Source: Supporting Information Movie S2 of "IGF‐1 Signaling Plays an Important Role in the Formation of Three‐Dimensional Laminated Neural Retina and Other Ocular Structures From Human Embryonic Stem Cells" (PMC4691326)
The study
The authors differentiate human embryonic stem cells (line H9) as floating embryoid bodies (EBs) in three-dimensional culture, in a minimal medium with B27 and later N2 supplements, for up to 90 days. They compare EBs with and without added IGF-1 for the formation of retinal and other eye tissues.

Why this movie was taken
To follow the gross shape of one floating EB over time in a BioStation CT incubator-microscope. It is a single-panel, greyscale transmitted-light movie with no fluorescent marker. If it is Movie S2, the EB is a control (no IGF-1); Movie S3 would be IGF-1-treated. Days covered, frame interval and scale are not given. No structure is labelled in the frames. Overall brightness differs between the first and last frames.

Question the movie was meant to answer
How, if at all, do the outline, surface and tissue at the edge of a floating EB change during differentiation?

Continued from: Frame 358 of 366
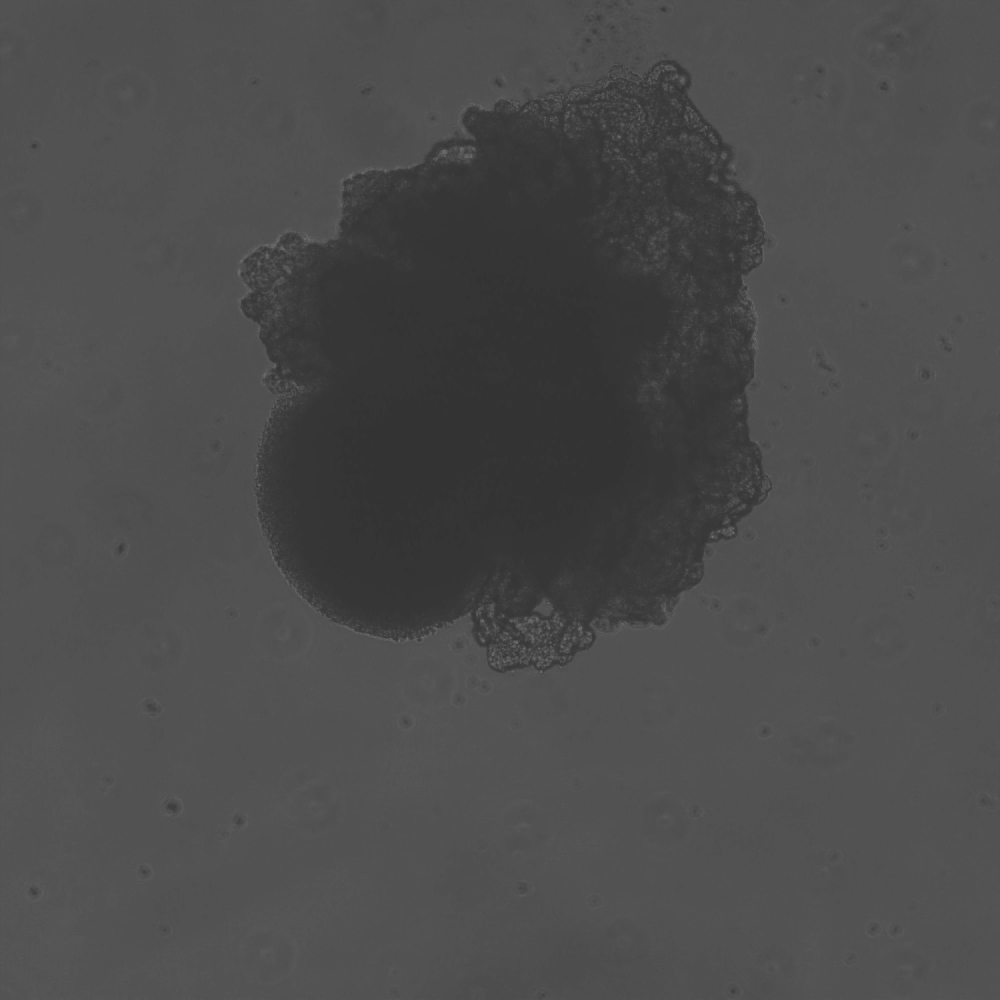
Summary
This embryoid body is a self-organising aggregate whose shape reflects cell adhesion, epithelial tension, proliferation, death and possibly lumen fluid. It keeps two kinds of tissue throughout: a compact, rounded lobe and thin, pliable sheets joined to an opaque core. It first expands, then shrinks. From frames 1 to 65 its silhouette grows by about 29%, opaque tissue spreads by about 80%, and the pointed pouch rounds into a dome. At frame 73 the silhouette drops by about 13% in one step that coincides with a changed background, most likely a tilt or a retraction of the sheets at handling. It then holds to about 129 and declines steadily, losing about 28% between 105 and 305 and ending about a fifth smaller than it began. Meanwhile the sheets fold, bud and open into a cobbled, translucent area, while the lobe's radius shows no measurable change after 105.

The movie contains 39 recorded views, each held for eight frames, and the last one enters at frame 305. That view is held and, from about 344, faded, so nothing after 305 carries new biology. Background and debris change together every two to five views, as expected from repeated medium exchange, and most abrupt rearrangements fall on those steps. No frame interval is given, so I cannot convert these to hours or days.

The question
The movie answers this largely for shape. The edge changes from broad, smooth-bordered flaps and a pointed pouch (frame 1), through a dome (49), to rounded lobules (105) and then a cobbled, granular sheet (273, 305). The lobe keeps its smooth curve; its surface layer of cell-sized beads is visible by 49 to 65 and then comes and goes with focus. Growth at the edge is real but not sustained. The main landmarks keep their order across the step at 73, so the edge can still be followed broadly, but one focal view cannot separate growth or shrinkage from tilt. The other two movies from this paper show bodies that begin much smaller in the frame and about double their silhouette, so late shrinkage is not general; which treatment each received is not marked. The movie shows no recognisable optic cup or clear pigmented patch, cannot identify retina, and alone cannot show an IGF-1 effect.

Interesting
1. The lobe stays round and the same size while neighbouring sheets deform and retract (105 to 305). It may be stiffer, with a continuous surface epithelium. I am fairly confident of the contrast, but unsure of its cause or cell identity. Micropipette aspiration or indentation, with sections stained for ZO-1, laminin, PAX6 and VSX2, would test this.

2. The sheets become cobbled as the silhouette shrinks, including between disturbances (225 to 273). Cells may be rounding up, contracting, dying or losing epithelial continuity. Collapse of human stem-cell aggregates in three-dimensional neural culture is known from other work, though very early there, around day 6 (PMC6908610). I am confident the silhouette falls, but less sure that volume does. Three-dimensional imaging with membrane and actin reporters, with and without mild myosin inhibition, could separate contraction from tilt and cell loss.

3. Loose bodies repeatedly gather near the margin, first beneath the dome (57 to 65), and are often cleared at the background changes. A cloud builds beside the translucent pole (281 to 305). This could be local cell death and extrusion, contributing to the shrinkage. My confidence is low to moderate, because debris drifts and handling moves it. Live caspase-3/7 and membrane-permeability dyes, with medium-change times logged, would test it; comparing IGF-1-treated bodies would ask whether survival signalling reduces it.

